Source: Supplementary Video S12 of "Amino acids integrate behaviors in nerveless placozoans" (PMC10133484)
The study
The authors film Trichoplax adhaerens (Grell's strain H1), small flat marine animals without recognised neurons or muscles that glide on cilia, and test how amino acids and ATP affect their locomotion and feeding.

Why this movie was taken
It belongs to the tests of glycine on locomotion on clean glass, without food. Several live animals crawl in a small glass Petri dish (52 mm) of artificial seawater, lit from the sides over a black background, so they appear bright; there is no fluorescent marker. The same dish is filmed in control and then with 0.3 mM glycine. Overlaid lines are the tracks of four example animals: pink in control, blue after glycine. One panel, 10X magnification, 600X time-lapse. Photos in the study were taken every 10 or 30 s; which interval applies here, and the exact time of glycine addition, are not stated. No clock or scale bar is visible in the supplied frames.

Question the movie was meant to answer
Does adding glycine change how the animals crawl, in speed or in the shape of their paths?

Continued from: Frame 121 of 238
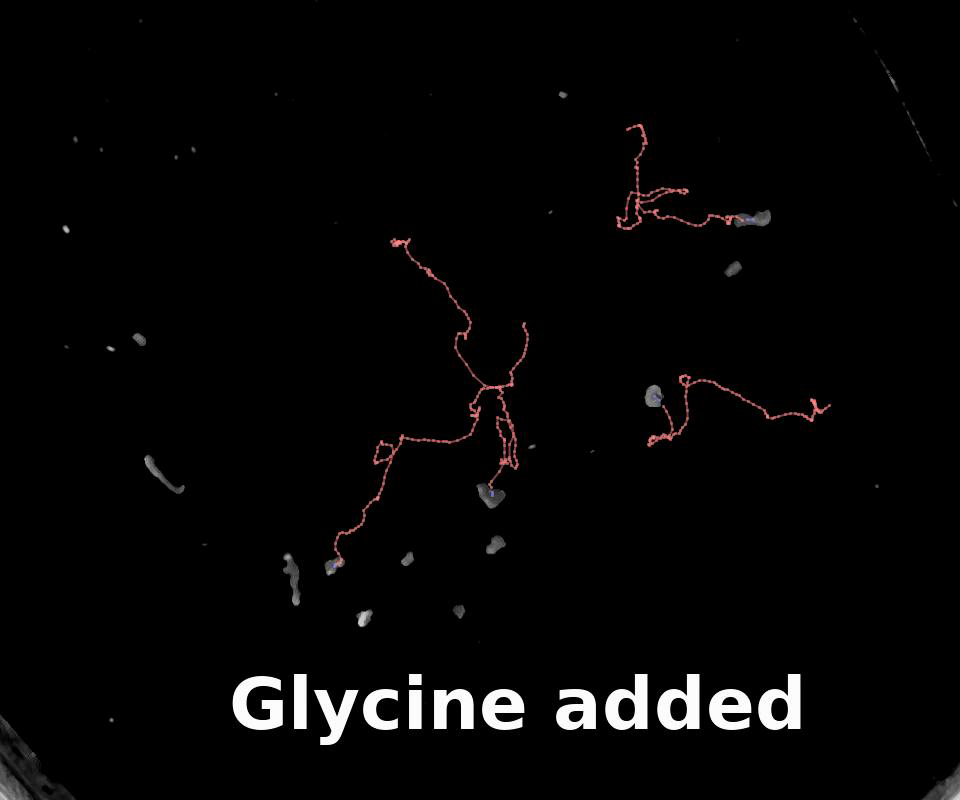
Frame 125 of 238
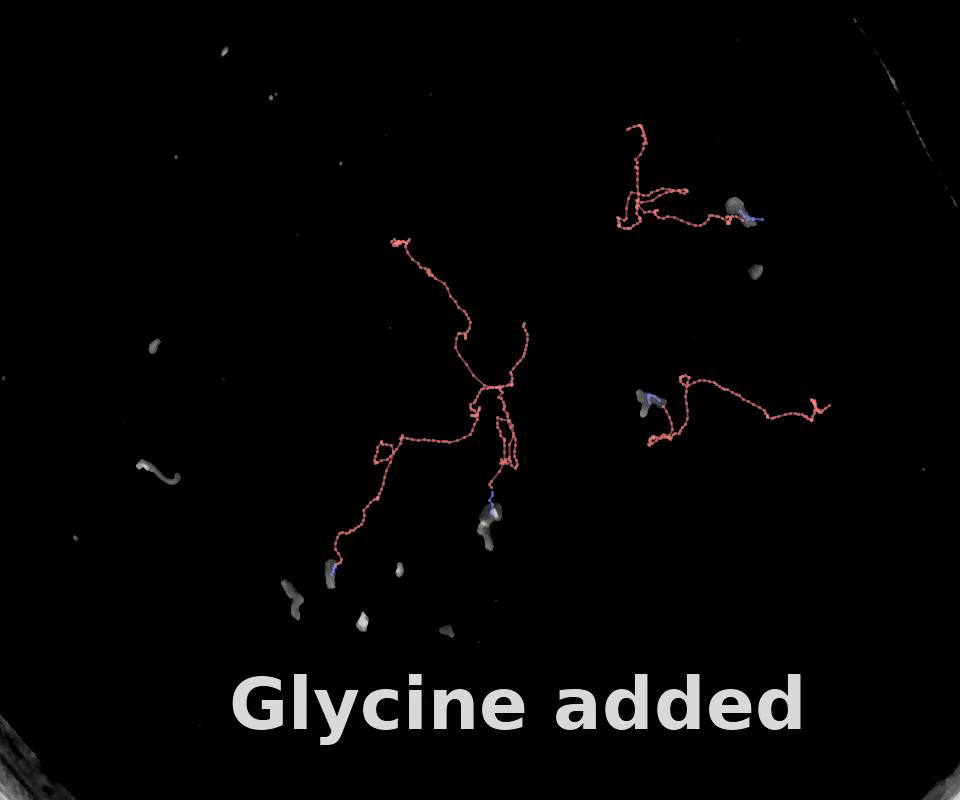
The animals are now in marked glycine, yet they still respond separately: some reverse, some stretch, some fold, with no shared stop or surge. The uppermost animal turns back along its own path as its former rear swells into the leading end, probably by realigned ciliary beating, the same kind of reversal seen in control.

The central animal's upper-left neighbour spreads across its heading while the untracked animal ahead lengthens toward it, and the two bodies touch or overlap. Bright patches at the junction may report overlap or folding, and this contact now confounds any glycine effect on that track. The fourth keeps advancing but changes from a rounded body to a branched one, as regions probably pull in different directions. The central animal ends its near-stall, stretching and moving off.

The small animal near the central one shrinks and brightens, consistent with contraction or folding, but the bright bottom one barely travels. The glycine tracks remain too short to compare speed or path shape.

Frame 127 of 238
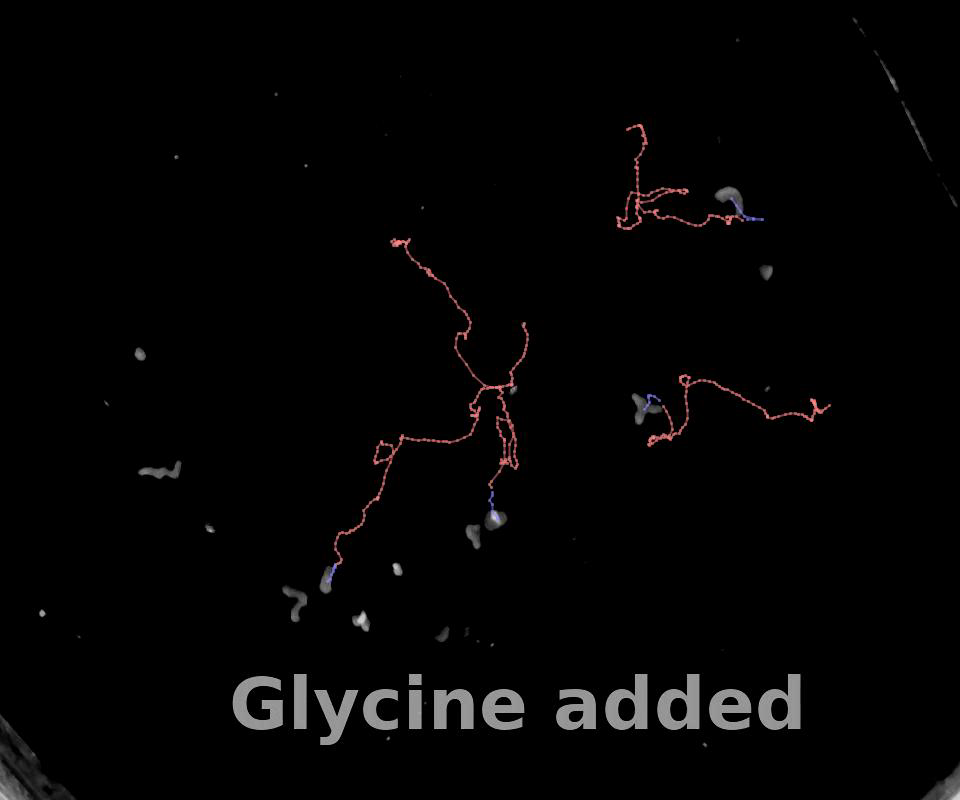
The two animals in contact come apart quickly, so the touch in glycine is another passing encounter and the two have not stuck together. The untracked partner shortens and draws away from the junction within one frame, then contracts further. The central animal's upper-left neighbour rounds up and almost stops. The bright patch inside it persists after separation, so it was probably a fold or thickened region of its own body and not overlap. Contact could have triggered the rounding, and glycine cannot be separated from that here.

The others do not share this pause. The central animal keeps gliding on its heading, and the uppermost curls into an arch as its broad leading end pulls on and its narrower rear follows. The fourth, drawn into three lobes, turns sharply while making little headway, probably because its regions still compete. The small animal below the uppermost moves outward. Glycine at this stage neither halts ciliary crawling nor aligns the animals' behaviour.

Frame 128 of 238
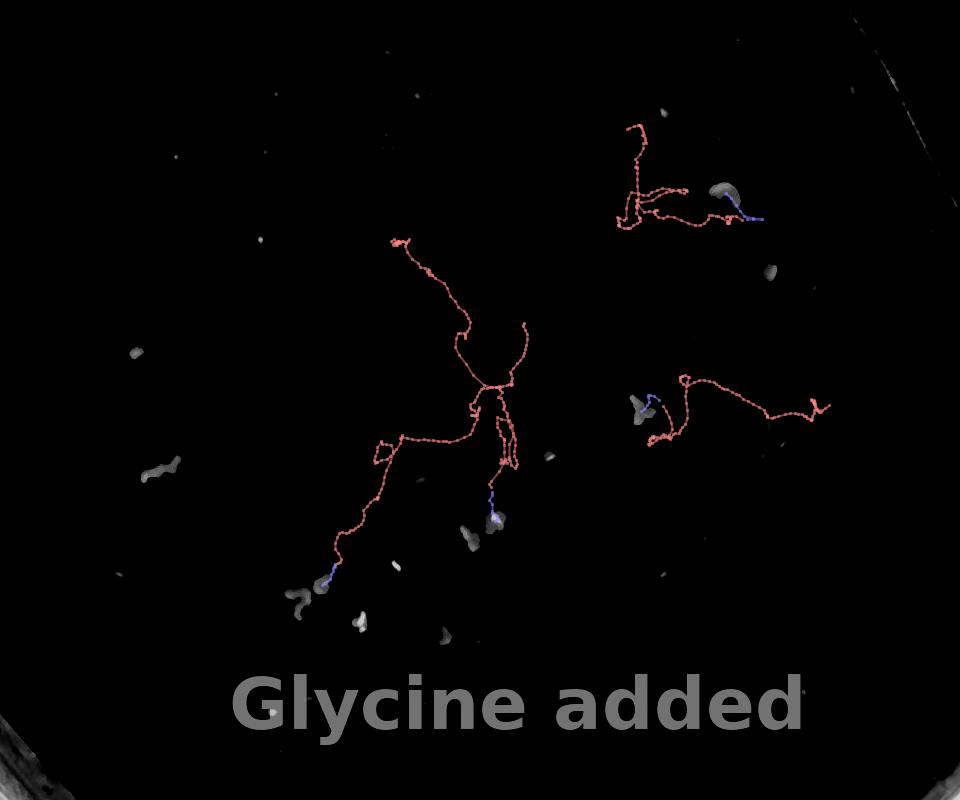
The animals keep reshaping independently in glycine, and the slow, lobed ones have not been released into faster runs. The central animal's upper-left neighbour stays almost in place with its bright fold intact, but pushes out small lobes, so its rounding is already loosening. Its former partner stretches again along a tilted axis, which makes its contraction after the contact brief and reversible.

The uppermost animal gathers its arch into a broader body as it edges on, probably because the narrower rear is catching up with the leading region. The fourth still has three lobes, but the one on its trailing side shortens as the body creeps away from it, perhaps because that region is losing the contest over direction.

The central animal rounds up as it closes on a bent, untracked neighbour, so another contact may soon confound its track. One frame cannot show a speed change, and none of this reshaping exceeds the control behaviour.

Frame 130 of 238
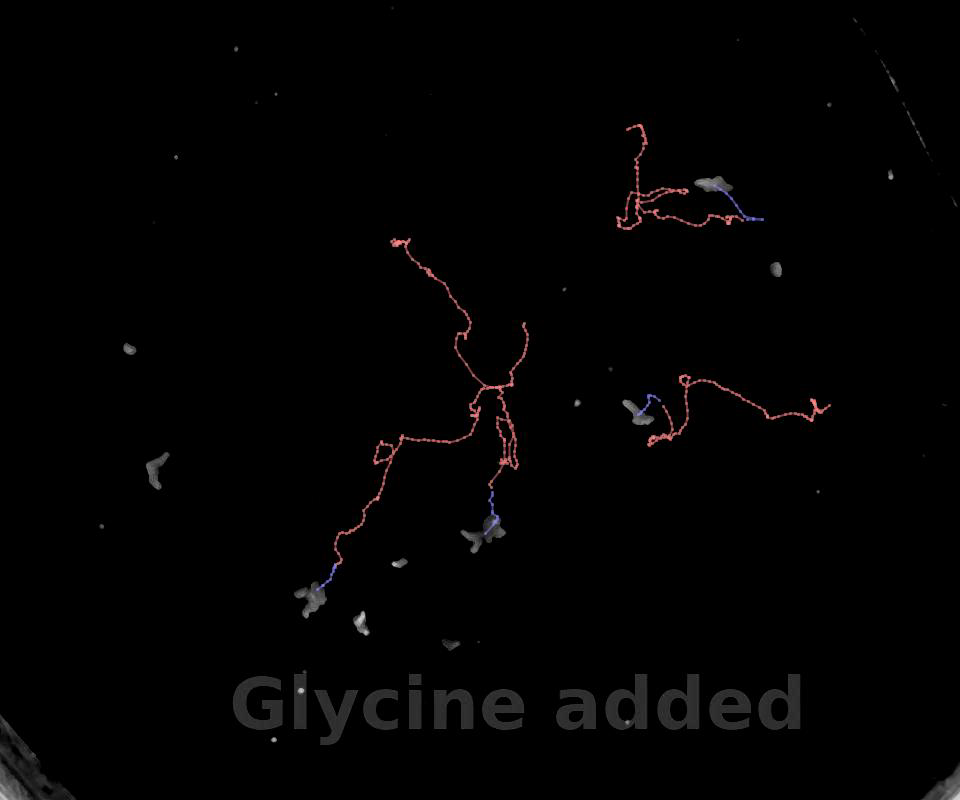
Two of the tracked *Trichoplax* now run into neighbours, so contact confounds half the example tracks just as glycine exposure begins. The central animal glides into its bent neighbour and their outlines join; a bright patch at the junction is brief, probably an overlap or raised margin.

The central animal's upper-left neighbour loses its bright fold within two frames, becoming broader and dimmer as it spreads. It then moves off toward its former partner, which has grown a forked outline, and they touch again. The earlier separation was therefore only temporary. Unfolding probably puts more cilia of the lower epithelium back on the glass, which would explain the renewed travel.

The fourth animal has pulled in its trailing lobe, leaving a simpler elongated body, but it still barely advances. The uppermost draws out along its heading and keeps moving. Glycine could favour such contacts, but chance meetings or attraction between animals are as likely, and contacts occurred in control too.

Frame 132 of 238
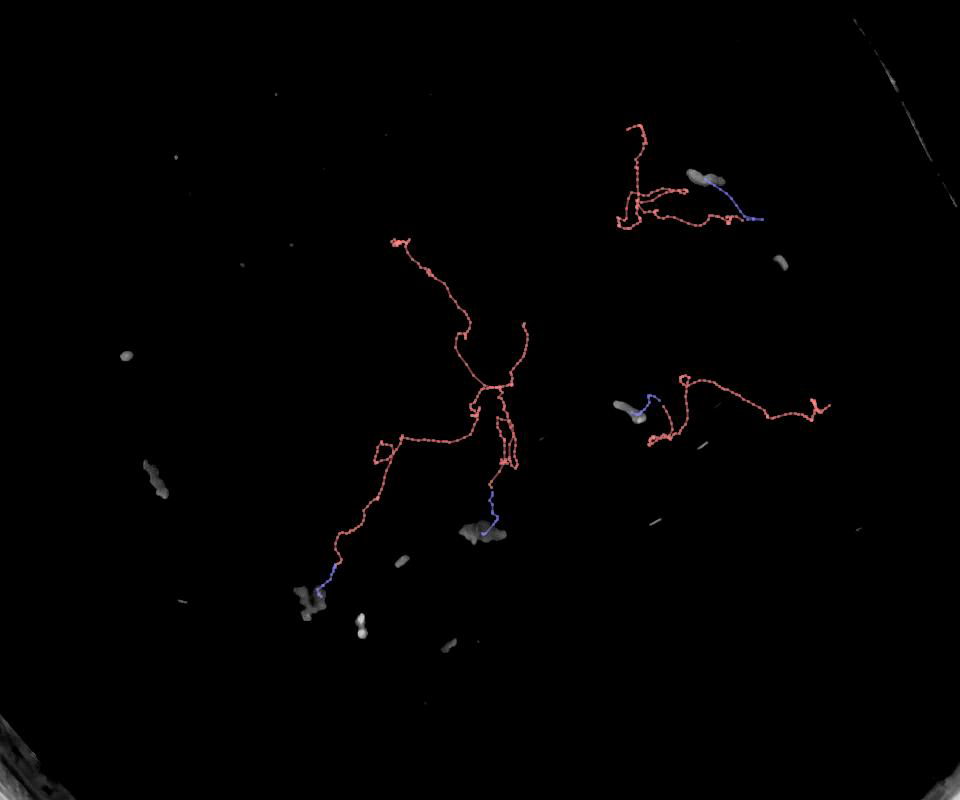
Contact has nearly stopped the central *Trichoplax*, probably because touching blocks or resets the lower epithelium's ciliary drive. It hardly advances over these frames, although a cleft opens between it and its bent neighbour within a frame and they may still touch at one edge.

The central animal's upper-left neighbour and its partner settle into one broad, continuous outline as the partner's fork draws in. They are packed together or overlapping, and nothing here shows tissue fusion. With the outlines joined, this track point probably follows the pair, so the animal's own travel cannot be read.

The fourth animal, in no contact, draws out a slender lobe and creeps that way, while its opposite end gathers into a bright knob, perhaps folded or contracted tissue being towed. The uppermost keeps edging along its heading but pinches into two lobes. The bright bottom animal narrows at its middle between two thick ends, probably by contraction, and a single brief constriction does not establish fission. Animals free of contact still move, so glycine has caused no general arrest.

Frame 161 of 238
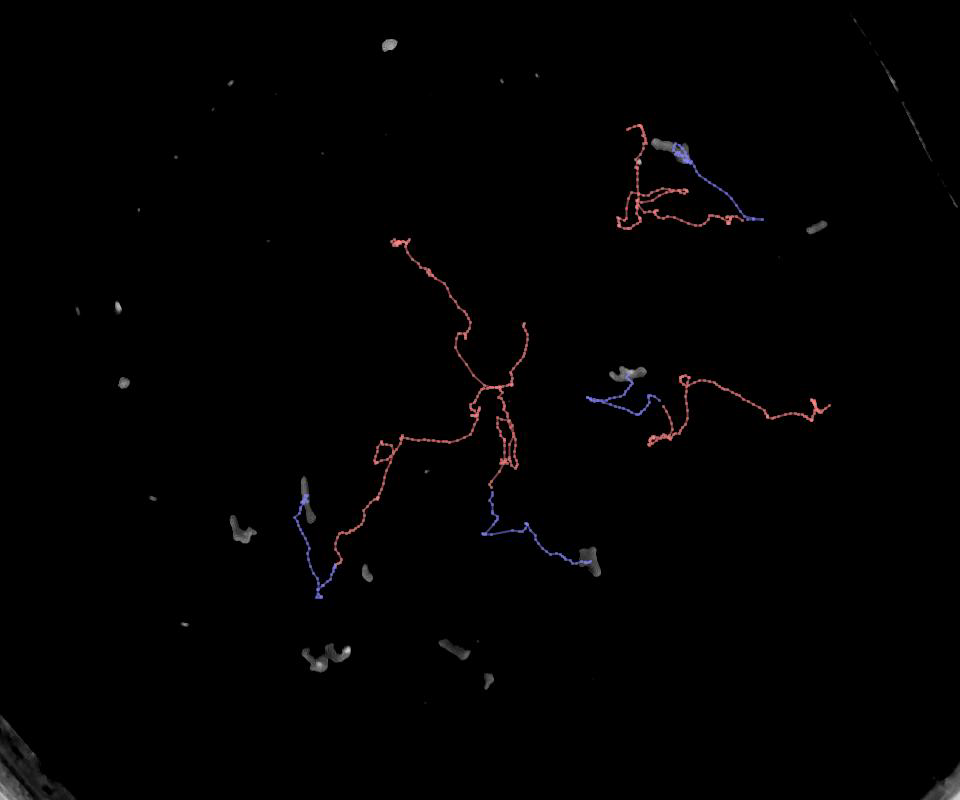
The *Trichoplax* recover directed crawling in glycine once contact ends, so the central animal's lost headway was probably local and temporary. It frees itself, nearly reverses and runs back alongside its control path, while its bent partner heads the opposite way. The other pair also splits, and the animal followed as the upper-left neighbour makes an undulating run across fresh glass. Its unusually long first step may partly be tracking shifting from the joined outline to one body, so it should not be read as a burst of speed.

The bright bottom animal, compact and almost still through the whole control, now unfolds. Its waist lengthens into a thin neck, its outline grows by about half and its brightness falls by nearly half, and it then becomes shorter and branched without dividing. Once flat it begins to travel, and it meets the bent partner by the end. Glycine could have released it, but this is one animal, and others unfolded at different times without glycine.

The other two tracks diverge in style. The uppermost runs almost straight, then stalls and jitters as it rounds and stretches again. The fourth doubles back, then turns aside and becomes lobed, as if regions pull in different directions. Glycine still shows no shared effect, and the runs, stalls and reversals resemble control.

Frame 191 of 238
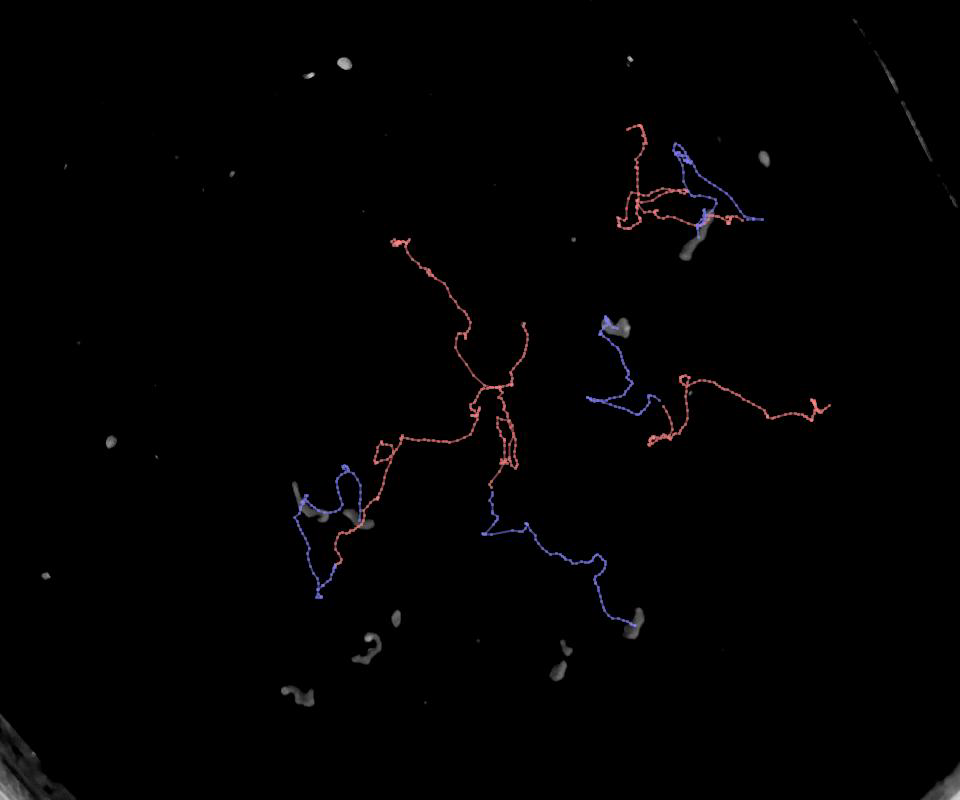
Crawling continues in glycine as runs broken by stalls and turns, the same repertoire the animals showed in control. Their stalls overlap but begin and end separately, so they look more like each animal resetting its own heading than a shared arrest.

The central animal runs, pauses while elongated and lobed, then loops back to its control path, where it comes close to an untracked animal moving in from outside. Its former upper-left neighbour makes a small hooked turn and briefly becomes compact and bright, probably folded, before it spreads and runs again. The fourth moves steadily away, then stalls and turns as it branches. The uppermost leaves its jitter, returns across its control path and lingers before drawing out on a new heading. Competing ciliary regions probably underlie these pauses.

The bent partner and the once-bright bottom animal separate, and one stretches into a thin arc before recoiling, so extreme elongation is again reversible. The average speed of the four tracked animals here matches their speed in control after flattening, so ciliary drive shows no measurable glycine effect.

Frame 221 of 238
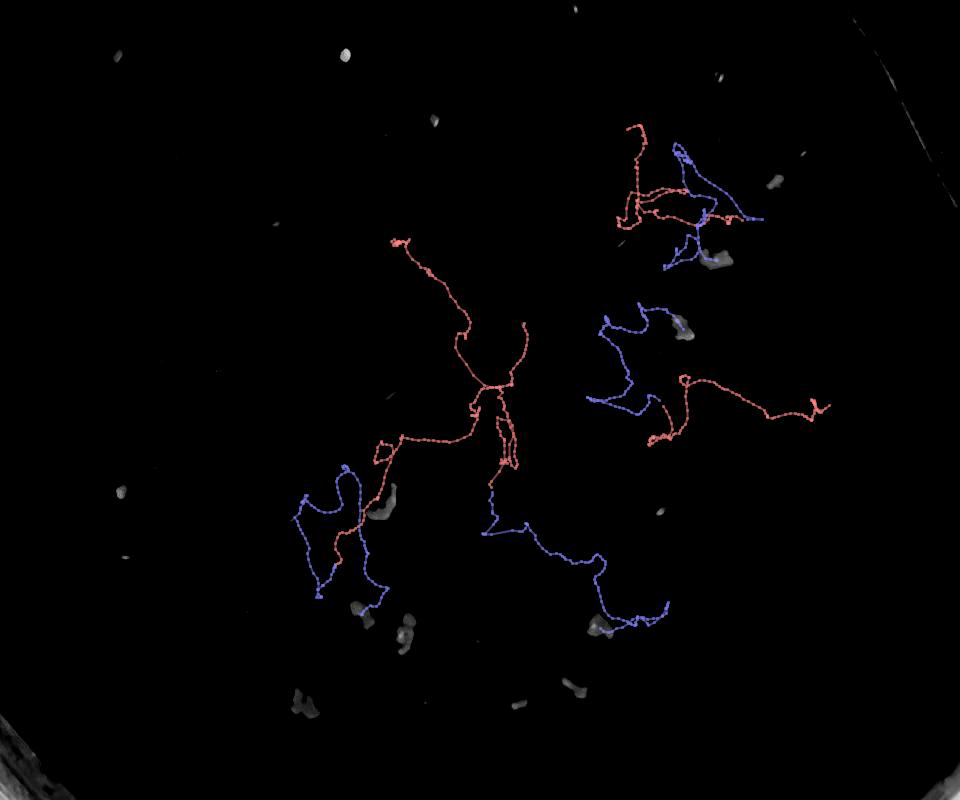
In glycine the tracked animals keep crawling and steering separately, and sharp reversals appear again without clear contact. The central animal crosses its control path on a steady run, then folds back at an acute angle. Its former upper-left neighbour creeps on, then returns almost along its own track past its turning point. In both, the lower epithelium's ciliary beat probably realigned.

The uppermost and fourth animals show a near encounter: the uppermost draws into a long bar while the fourth sends a lobe toward it, but a gap remains. The uppermost then doubles back, and the fourth pulls in its lobe and bends away. Secreted cues could contribute, though control reversals needed no neighbour.

The untracked animal near the central one first backs off, then returns and stretches across the path the central animal has left. Among the lower animals, a small compact one and a larger one drawn into a U are plainly separate bodies that come close, part, and touch again by the end, while another pair parts. The bright compact animal at the top barely moves, so glycine has not made every animal spread or travel.

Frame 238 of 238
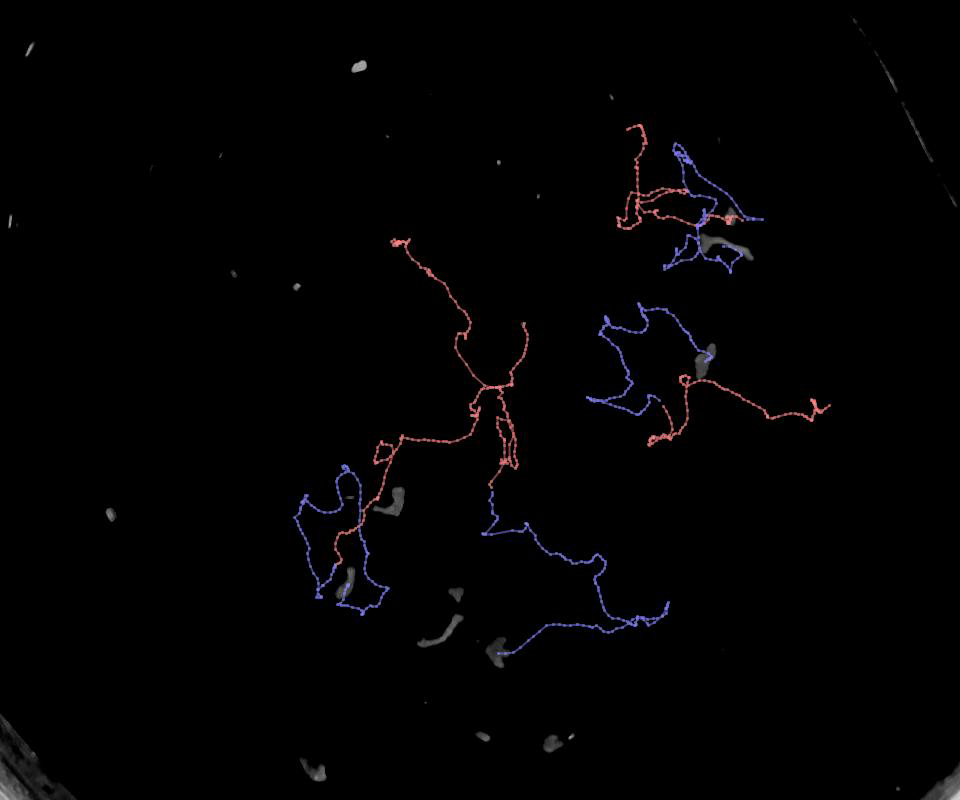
The *Trichoplax* end the recording still crawling and steering independently in glycine. The animal followed as the upper-left neighbour makes a fairly straight run over fresh glass before veering, as expected when most of its cilia pull together. The uppermost completes a small hook and draws out into a bar as a small untracked animal approaches it. The fourth advances to the edge of its control path, while the central animal turns back inside its own loop.

Among the lower animals, the small compact one and its larger partner come apart again after their touch. The larger one first gathers into a bright, rounded body, then opens into a bent shape and stretches into a long strand. The two were separate before they met, so this is a parting and not fission, and the strand is one animal strongly elongated.

The control and glycine halves span equal numbers of frames. Their average speeds are nearly the same, and sharp turns are about as frequent. All four tracked animals end closer to where that half began in glycine than in control, which may mean more looping back, but over shorter spans their paths spread only slightly less. At 0.3 mM, glycine therefore leaves ciliary crawling intact; four tracks, contacts and settling-in limit any claim about path shape.

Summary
*Trichoplax* crawls on the cilia of its lower epithelium. With no recognised neurons or muscles, its heading probably depends on which ciliated regions agree on a beat direction, while contractile cells reshape the body. Only frame numbers are usable as times. If the visible rim is the wall of the 52 mm dish, the tracked animals move roughly 0.17–0.19 mm per frame. That is about 6 µm/s for one photo every 30 s and about 18 µm/s for 10 s. A reported speed near 5 µm/s (PMC10089153) favours 30 s, so the movie probably spans about 2 hours, with about an hour in glycine.

At frame 4 most animals were compact and bright. By frame 34 many had flattened onto the glass and begun to travel. From frames 34 to 120, in control, the tracked animals ran, stalled, looped and reversed, often stretching or growing lobes before choosing a new heading. The glycine label appeared faintly at frame 113, and the first glycine track points at frame 121. No shared arrest or surge followed. Two tracked animals touched neighbours around frames 124–135; the central one nearly stopped from about frame 130, and both then travelled freely by frame 161. A lower animal that had stayed compact through the control unfolded between about frames 130 and 146. Runs, stalls and reversals continued to frame 238.

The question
The movie gives a mostly negative answer. Glycine at 0.3 mM neither stops crawling nor changes its speed: the four tracked animals average about the same displacement per frame after flattening in control as in glycine, and so do the animals taken together. Sharp turns are equally common, about one step in six in both halves. The same all-animal measurement on the study's GABA film finds speed falling to about half after 6 hours, so a change of that size would have been seen.

Path shape is less settled. All four tracked animals end closer to where that half began in glycine than in control, which may mean more looping back. However, the control paths include the first dispersal after settling in, differences over shorter spans are small, and the untracked animals do not show the trend. Only four examples are drawn, contacts disturbed two of them soon after addition, there is no parallel dish given plain seawater, and a response that takes hours would be missed.

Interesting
Flattening accompanied the start of travel (frames 4–34), but the order varied: one animal spread before leaving, one travelled while spreading, and one spread and still lingered. Spreading may give more cilia contact with the glass, and its timing could reflect recovery from handling. I am fairly sure of the association but not of the cause. The late unfolding of one animal just after glycine (frames 130–146) could be a response or chance. Side-view imaging of contact area and ciliary beat, with and without glycine, would test it.

Animals often elongated or became lobed, stalled, then reversed with the former rear leading (frames 62, 86, 125). Competing ciliary regions may settle the heading, like a decision without a head. I am confident of the reversals and moderately so of the mechanism. High-speed imaging of cilia across the body, with peptide or calcium perturbation, would test it.

Neighbours may affect steering. In control one animal stopped and began to back off while a gap still separated it from another (frames 87–92), before their outlines joined. In glycine the central animal nearly stopped during contact and left afterwards (frames 129–161). Secreted signals, water moved by cilia or touch could each reset ciliary beating. My confidence is low: there were few encounters, some close passes had no effect, and stalls also occurred alone. Comparing staged encounters with inert beads, conditioned water and isolated animals, with and without glycine, would test it.

